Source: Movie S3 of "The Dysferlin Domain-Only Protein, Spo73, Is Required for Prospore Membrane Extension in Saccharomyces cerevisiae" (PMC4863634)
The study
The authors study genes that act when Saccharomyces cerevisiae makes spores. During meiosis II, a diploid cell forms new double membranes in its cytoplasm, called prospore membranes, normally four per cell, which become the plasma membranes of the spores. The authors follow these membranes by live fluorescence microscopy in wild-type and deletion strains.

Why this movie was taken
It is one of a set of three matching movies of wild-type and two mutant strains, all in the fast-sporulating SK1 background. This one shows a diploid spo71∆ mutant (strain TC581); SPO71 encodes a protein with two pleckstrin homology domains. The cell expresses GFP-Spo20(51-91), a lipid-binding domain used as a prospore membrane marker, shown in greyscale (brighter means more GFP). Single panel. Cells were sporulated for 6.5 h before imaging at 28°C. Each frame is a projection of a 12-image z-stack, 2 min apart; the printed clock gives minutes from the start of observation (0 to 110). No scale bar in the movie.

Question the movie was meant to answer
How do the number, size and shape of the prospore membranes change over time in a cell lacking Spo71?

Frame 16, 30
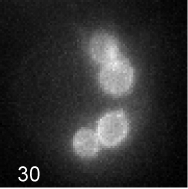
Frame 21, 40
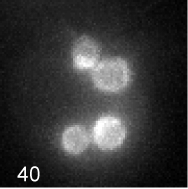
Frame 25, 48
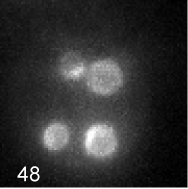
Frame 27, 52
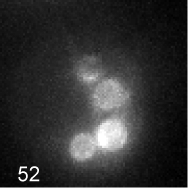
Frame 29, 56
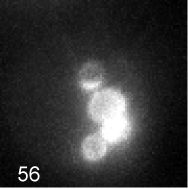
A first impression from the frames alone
An oval prospore membrane rounds up just as a thick marker-rich crescent forms on one side. Seen: the sac is oval at 34 min. At 36 one long side has a brighter rim. By 40 it is nearly round, with a broad crescent that sharpens and persists to 48 min, including after the small neighbour moves away. Earlier, at 28-30 min, it had a small bright corner at one end. Established: wild-type prospore membranes round up abruptly at closure. Inference: rounding at nearly constant outlined area while one region becomes marker-dense could mean surplus membrane is packed into a fold or doubled wall, that the mouth lip collapses or thickens, or that an acidic lipid domain separates. An attempted closure that gathers membrane on one side would link the two events. A tilted cup seen through its rim is the main alternative.

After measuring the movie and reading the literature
A yeast spore sac gains a bright crescent
In one yeast cell lacking Spo71, one of four spore-forming membrane sacs changed from oval to round within about four minutes while fluorescent marker became concentrated in a crescent on one side; a second sac also gained a crescent, but the cause, and whether rounding and crescent are linked, are untested.

The tests that would settle the cause could not be run: there are no single z-slices, no leading-edge or second membrane marker in this movie, no closure test, and only one spo71∆ cell. What follows separates what is seen from what is inferred.

Budding yeast wraps each meiotic nucleus in a double membrane that normally lengthens, closes and becomes round. Without Spo71 the sacs stay small. The first reader saw one oval sac round up as a bright crescent formed.

Seen: in 1 of 4 sacs of this cell, the axis ratio fell from 1.39 at 34 min to 1.07 at 38 and stayed at 1.02-1.05 to 48, while the brightest rim sector rose from 1.10 to 1.35-1.40 times the median. The smallest sac in the same frames stayed even, and at 48 min a clear gap rules out overlap with it. The crescent is clipped at white. It starts at 36 min, but is strongest 6-10 min after rounding. A second sac, at the top, also gained a crescent, with no measured lasting rounding. The other two did not keep one.

Other movies do not settle the link: rounding with a clean crescent was found in 0 of 4. In spo73∆ S2 a one-sided patch is visible with no rounding seen, but overlap and unstable fits, including a control sac with an equal dipole in two frames, make it weak. Wild-type S4 shows bars after abrupt rounding, confounded by the sister sac.

Could rounding supply surplus membrane? Undecided. A prolate-to-sphere estimate frees about 2% of surface, but single frames range from -4.7% to +2.8%. The crescent's signal excess is barely above its earlier range at 36-42 min and clearly higher only at 44-48.

Inferred: a patch of extra membrane in the wall is my preferred cause, at about 40%. The source paper finds intraluminal vesicles in 68 of 167 spo73∆ membranes, cites them for spo71∆, and shows a one-sided arc of them. Nobody here matched such vesicles to a crescent. Membrane gathering at a closing mouth is the main rival; lasting Don1 in 49 of 116 spo71∆ membranes and S4 favour it. Tilt is not excluded.

The source prints the patches in Fig. 1C at 40 min without comment in the passages read. Figs 4-6, the tables and the full Methods were not opened. Keyword reading of five related papers found no live account. What remains new is small: a live time course on 2 of 4 sacs in one cell.

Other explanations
1. Leading-edge or mouth membrane gathering at closure, about 25%. For: wild-type S4 bars after rounding; Don1 stays concentrated in 42% (49/116) of spo71∆ membranes (Fig. 3E). Against: no lip marker in this movie, so the mouth position is unknown; sacs S and M show no lasting crescent. 
2. Projection geometry (tilted cup, or a flattened sac turning), about 20%. For: only projections exist; outline area falls 11%. Against: a prolate sac turned end-on predicts about 668 px, while 808-871 px was seen; the crescent stays on one side of a round outline for about 10 min. A non-prolate sac or partial turn is not excluded. 
3. A small extra membrane body, or an object above or below the sac, about 10%. For: extra puncta occur early here and in S5. Against: no approaching punctum seen at 32-36 min. 
4. Anionic-lipid domain without extra membrane, about 5%. For: lipid-binding marker, no clear net gain in signal. Against: nothing specific; no second marker. 
Display scaling and overlap with sac S are rejected. Saturation clips the crescent but does not create it: the even sac S is in the same frames.

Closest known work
Nearest opened: PMC4863634 (source, opened in part), same strain and movie; reports intraluminal vesicles by EM in spo73∆ and cites them for spo71∆. Left as new: only the live time course of a one-sided crescent on 2 of 4 sacs in one cell, one of them with measured rounding. PMC4659569 (opened by keyword): spo71∆ and spo73∆ fail to elongate; no one-sided patch in passages read. PMC8372973 (opened by keyword): Spo71-Spo73-Vps13 and PI4P; no crescent in passages read. PMC7828665 (opened by keyword): rounding, closure, and extra anucleate compartments in smk1∆/ssp2∆; different genotypes and separate compartments. PMC10890087 (opened by keyword): review; spo71∆ does not close early. PMC4411106 (opened by keyword): Vps13 and PI4P; no crescent. PMC4245137 (search result only): Spo20 motif and anionic lipids. The primary paper for spo71∆ vesicles (source reference 12) was not opened.

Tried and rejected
Threshold plus watershed merged touching sacs, replaced by edge fits. A robust-sampling ellipse script returned nothing. S4 sector profiles failed at frame 51 through a coordinate slip and elsewhere include the sister, showing several peaks, so S4 is by eye only. 
S2 is withdrawn as strong evidence: the bright sac overlaps its partner at about frames 9-13, so the early patch may be overlap; the frame 14 fit is poor (162 px). In frames 15-19, mostly clear of the partner, the direction ran 242, 245, 273, 322, 336 degrees, but after frame 20 it touches other sacs and goes 346, 359, 276, 323, not a steady turn. The S2 partner used as control gave dipole 0.18-0.19 at frames 14-15, as large as the bright sac's, probably from misplaced fits; it fell to 0.05-0.11 later. So the S2 dipole values do not separate patch from control in every frame. 
Sac T fits before 38 min jumped to neighbours. After 50 min B overlaps and saturates. Frame 57 duplicates 56, without effect.

